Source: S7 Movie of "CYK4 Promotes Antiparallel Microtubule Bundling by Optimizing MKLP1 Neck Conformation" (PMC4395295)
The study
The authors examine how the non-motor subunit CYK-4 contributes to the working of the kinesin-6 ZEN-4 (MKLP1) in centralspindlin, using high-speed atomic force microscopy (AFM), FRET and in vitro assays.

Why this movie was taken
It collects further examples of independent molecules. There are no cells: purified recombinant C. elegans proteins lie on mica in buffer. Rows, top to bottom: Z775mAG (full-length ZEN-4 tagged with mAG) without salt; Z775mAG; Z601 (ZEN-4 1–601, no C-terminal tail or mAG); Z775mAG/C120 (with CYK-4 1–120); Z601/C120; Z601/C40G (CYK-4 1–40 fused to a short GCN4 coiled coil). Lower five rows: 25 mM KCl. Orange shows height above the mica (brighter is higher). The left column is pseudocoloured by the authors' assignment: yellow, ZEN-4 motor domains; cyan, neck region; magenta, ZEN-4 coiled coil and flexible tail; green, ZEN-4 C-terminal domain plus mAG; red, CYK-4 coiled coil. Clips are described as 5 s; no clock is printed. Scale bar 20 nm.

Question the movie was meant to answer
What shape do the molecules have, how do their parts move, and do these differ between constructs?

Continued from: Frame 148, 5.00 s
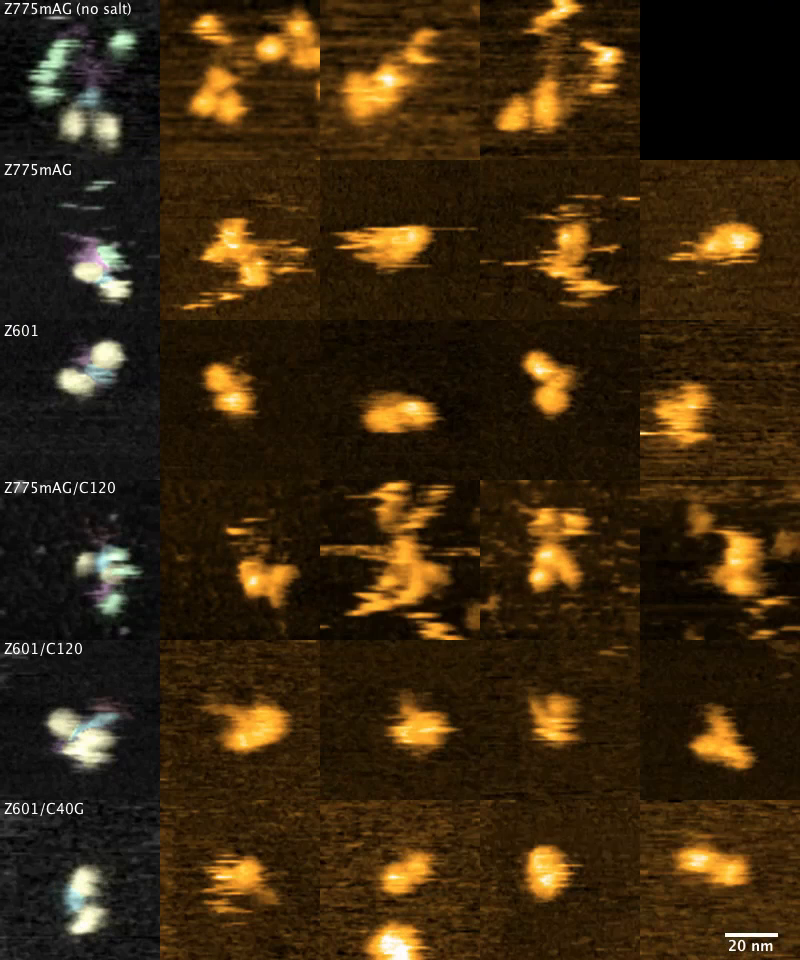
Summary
ZEN-4 dimers behaved as two motor domains on a long, flexible neck, with C-terminal/mAG domains on slack tails. Without CYK-4, Z601 motors repeatedly parted and re-paired. One dimer, compact at 0.82 s, was wide open at 1.33–1.53 s and closed by 1.67 s. Another, extended at 1.33 s, folded shut by 1.43 s and was open again by 1.53 s. A third formed a dumbbell at 3.06 s and closed by 3.16 s. In the assigned Z601 the neck changed sides relative to the motors, and the coiled coil did so mainly after 4 s.

With CYK-4 fragments, the complexes still pivoted and sometimes opened. In the assigned Z775mAG/C120, the neck was usually a rod between the motors with CYK-4 at the same end from start to finish; its motors gathered on one side at 1.63–1.77 s. That clip was scanned every 0.20 s and plays at twice true speed, so this polarity lasted about 10 s. The assigned Z601/C120 reoriented around 0.6 and 1.02–1.33 s, and from about 3 s its neck and CYK-4 stayed on one side while swinging through about 80°.

In full-length ZEN-4 without salt, mAG domains ranged up to about 42 nm apart (2.14 s) as the motors barely moved, though the motors drew in by about 5 nm at 2.45 s. In 25 mM KCl, tails and mAG mostly streaked. Thermal motion probably drives these changes, with mica and tip contributing.

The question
The movie largely answers this. Motors resolve as two lobes that part, pair and swing (Z601 at 1.12, 3.98 and 5.00 s), while tails and mAG move independently (no salt, 2.24 s).

The constructs differ in how much their shape varies. Across scans, the longest span of each molecule varied by 3.1–4.5 nm (standard deviation) in the five Z601 dimers, but by 0.9–1.9 nm in the five Z601/C120 and 1.0–2.7 nm in the five Z601/C40G complexes. CYK-4 complexes more often keep triangular, forked or oval outlines, and C120 complexes a neck wedged between the motors (Z601/C120 at 3.98 and 5.00 s). CYK-4 does not simply close the motors: average spacing in the assigned molecules was about 16 nm in Z601 and 14 nm in Z601/C120 and Z601/C40G, and Z775mAG/C120 motors lay about 19 nm apart at 2.96 s. This fits other work in which CYK-4 binding to the neck restricts the arrangement of the motor domains (PMC7876049). Exceptions include the sideways Z601/C40G neck at 5.00 s and a Z601 dimer that stayed close-paired until about 2.1 s. With five molecules per construct, author-assigned domains, mica contacts and unequal scan intervals, no mechanism is proved.

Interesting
1. One Z601 motor stayed in place while its partner closed and reopened (1.33–1.94 s). The neck may let one motor search while the other is bound, as stepping along a microtubule would require. In other work, CYK-4 prevents both motors from engaging a single microtubule at once (PMC7876049), so this searching may be what CYK-4 curbs. I am fairly sure of the motion, but unsure of its relevance, since mica probably did the holding. Faster AFM, or single-molecule FRET across the motors on microtubules, with and without CYK-4, could test it.

2. The assigned Z601/C40G looked less settled than the assigned Z601/C120 (span varying by 2.7 against 0.9 nm), especially from 3.47 s. CYK-4 residues 41–120, or its native coiled coil, may help orient the neck beyond the binding segment. Confidence is low: the other four molecules of each kind varied about equally. Blind scoring of neck angles in many dimers, including intermediate truncations, would test this.

3. Salt loosened tails and mAG more than motors, visible from 0.00 s. The tail or C-terminal domain may bind negatively charged mica electrostatically, which could hint at affinity for acidic partners. I am moderately sure of the salt effect, but the link to partners is a guess. Salt titration, charge mutants and an mAG-free construct would separate tail from tag.

